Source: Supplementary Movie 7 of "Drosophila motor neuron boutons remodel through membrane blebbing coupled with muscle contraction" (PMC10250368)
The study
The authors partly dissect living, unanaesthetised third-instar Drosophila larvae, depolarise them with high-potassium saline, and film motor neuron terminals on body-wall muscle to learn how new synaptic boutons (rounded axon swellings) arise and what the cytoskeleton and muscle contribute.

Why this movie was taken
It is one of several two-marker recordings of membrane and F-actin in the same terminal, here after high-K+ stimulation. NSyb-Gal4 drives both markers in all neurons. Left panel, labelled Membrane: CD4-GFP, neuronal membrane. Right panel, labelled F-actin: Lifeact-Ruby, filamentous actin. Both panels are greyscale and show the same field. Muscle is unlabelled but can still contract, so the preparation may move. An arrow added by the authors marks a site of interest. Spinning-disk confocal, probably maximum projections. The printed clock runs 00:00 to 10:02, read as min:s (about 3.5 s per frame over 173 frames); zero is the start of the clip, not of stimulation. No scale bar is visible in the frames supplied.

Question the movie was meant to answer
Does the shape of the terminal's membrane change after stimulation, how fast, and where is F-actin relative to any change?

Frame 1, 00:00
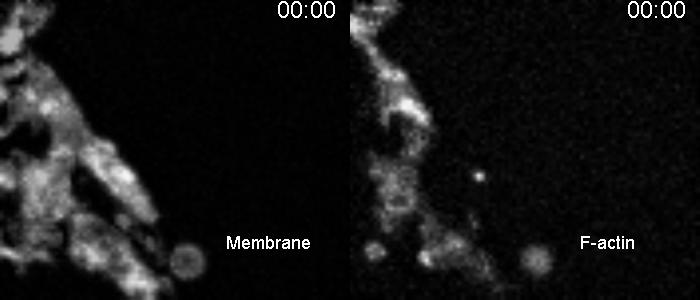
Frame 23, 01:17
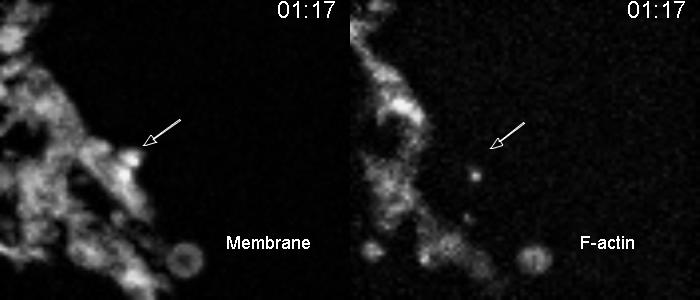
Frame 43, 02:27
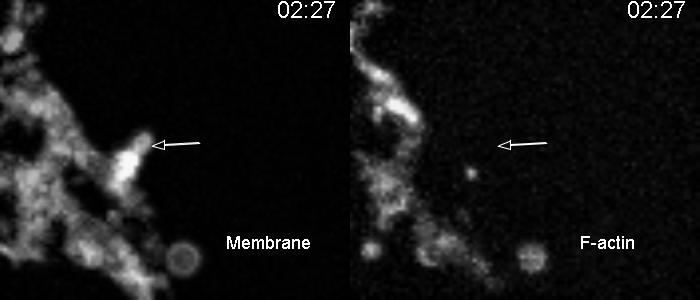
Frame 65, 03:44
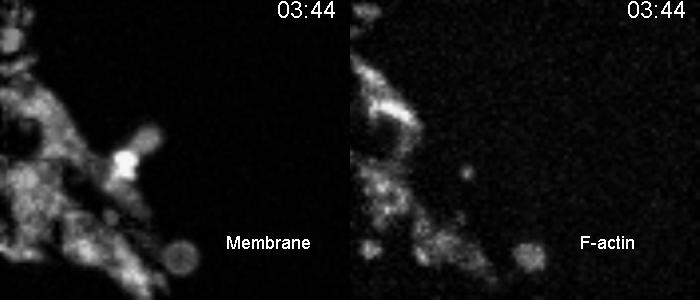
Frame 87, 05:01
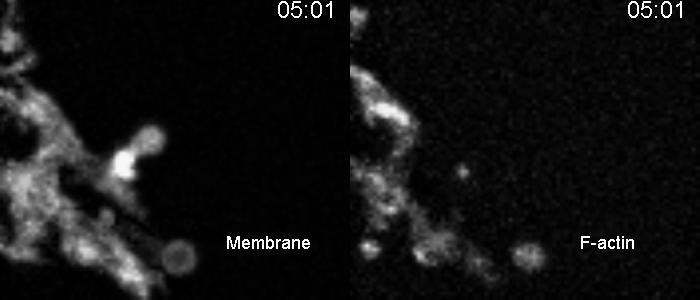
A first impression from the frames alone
The branch empties from both sides as one very bright base condenses beside the F-actin punctum. Frames: at the start CD4-GFP labels the whole thick tapering branch. By about frame 43 the original tip and the upstream shaft are both faint, and by frame 65 most signal sits in a compact block much brighter than anything else in the field. The finger and bulb are much dimmer than this block. Inference: the branch may be collapsing or folding toward one anchored point, with the finger as a side product, rather than simply supplying a bud. The block could be folded membrane, accumulated internal membrane, or a shaft tilted end-on. Simple inflation from a steady parent branch would not predict this accumulation below the bulb.

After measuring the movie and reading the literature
Nerve branch empties as its bud brightens
In one event in one film of a fly nerve ending, membrane label faded from both arms of a small branch while a first outgrowth between them became the brightest spot in the field and then pushed out a second, dimmer bulb.

Two limits come first. The combined event did not repeat (0 of 5 other movies opened), and the decisive tests, unclipped raw stacks with summed and side views and a cytosolic marker, cannot be run on this file. Everything below is one event.

What the reader saw is in the pixels. Tracked against the F-actin punctum, the upstream shaft loses 58% of displayed membrane signal by frames 46-55 and 74% by the end; the tip loses 43%, then 59%. The base box gains 54% and a bulb appears. The block is clipped, so its gain is a minimum. A detached sphere, the trunk and edge sharpness stay fairly steady. Yet in 51 windows over other tissue some also lost half or more (minimum ratio 0.28); the shaft's 0.34 is in that low tail, and the tip's 0.50 is not exceptional.

The block's identity needs correcting. Its site was empty at the start. A dim bleb appeared there around frames 15-20 and brightened, and the bright centroid ended 12-17 pixels to the bud side. The finger and bulb are a second outgrowth from it, which fits the authors' label, sequential bouton formation.

Does branch membrane supply it? Losses (about 97k) are of the same order as gains (at least 78k plus 72k), and jumps in shaft loss fall in frames 30-40, as the finger emerges. Against this, the tip was fading before the first bleb, the base rose ahead of most shaft loss, and gains exceed losses by about 53k. Redistribution is my leading inference, about even odds; tilting or local internal membrane remain. The analyses used maximum projections, which are not additive. Collapse toward an anchor is not shown: the residual arms fade in place, and no role for the punctum was tested.

Movies 1 and 2 have a bright patch at the budding site before the bud, without measured gain, though clipped. Movies 6, 8 and 9 show no comparable block, on weaker tests.

The paper holds part of this: bright base puncta and suggested vesicle dynamics, the block in Fig. 2c,e, and the falling 'Axon' membrane line in Supplementary Fig. 6b. In what I read it does not describe emptying from both sides. Redistribution in blebbing and bleb-base membrane structures are known in other cells. I score it a modest new case of a known kind.

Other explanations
1. Geometry: part of the branch lifts or tilts end-on, so it looks brighter while the arms dim or leave the imaged volume (about 25%). For: maximum projections, movable muscle, stepwise shaft loss, other tissue windows that also lose half or more. Against: arms keep their footprint, the neighbouring-tissue sum does not jump, a new body forms outside the old outline. Not testable here.
2. Local intracellular membrane (vesicles/endosomes) gathers at the bud, with shaft loss separate (about 20%). For: the authors' suggestion; base gain ahead of shaft loss; gains exceed losses; Movies 1 and 2 have a bright patch without parent emptying. Against: large concurrent arm loss in this event.
3. Focus drift, bleaching or display rescaling alone (about 5%). Against: sphere, trunk, sharpness.
4. Simple inflation from a steady parent: disfavoured for this event by the shaft's -58% to -74%; compatible with Movie 2, where the parent falls about 20-35% over 25 min (row sums 3362-3400 to 2741-2654) while the bulb grows many-fold.

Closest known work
Nearest: PMC10250368 (source; opened). Same event; bright base named as a general feature and axon decline plotted. Left as new: fading on BOTH sides of the bud, the first bleb becoming the dense block, and the rough budget, in 1 event.
PMC13213987 (opened, passages): membrane invaginations at the bleb base during expansion, near residual actin cortex. Differs: blebbing non-neuronal cells, inward structures that vanish on retraction, no parent emptying in passages read.
PMC6391022 (opened, passages): zebrafish germ-cell blebs fill by redistribution within the cell, with membrane-fold release. Differs: cytoplasm measured, no bright block.
PMC6709223 (opened, passages): high-K+ fly NMJ, filopodial and rapid-budding routes; no parent emptying in passages read.
PMC8371123 (search result only): membrane reservoirs.

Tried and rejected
- Base step at frame 14 (148k to 167k): partly the printed arrow; not used.
- My earlier statement that losses begin with the first bleb: withdrawn, as the tip falls earlier.
- Late base plateau: clipped, not read as a steady state.
- Flat base in Movies 1 and 2: clipped at 252-255, so weak evidence of no gain. Movie 2 frame 1 was mistracked and is excluded; its blank stretch was skipped.
- Movie 1 parent drop at frames 115-120 (124k to 83k): tracked point jumped; not used. Before that the parent was 114k-131k, not emptying.
- Movie 8 parent: early dimming 51 to 37 and late rise to 175, both in a fixed box with drift; not used.
- Movie 6 maxima fall from 158 to 125, no block.
- Searches on retraction and beading gave no closer title.

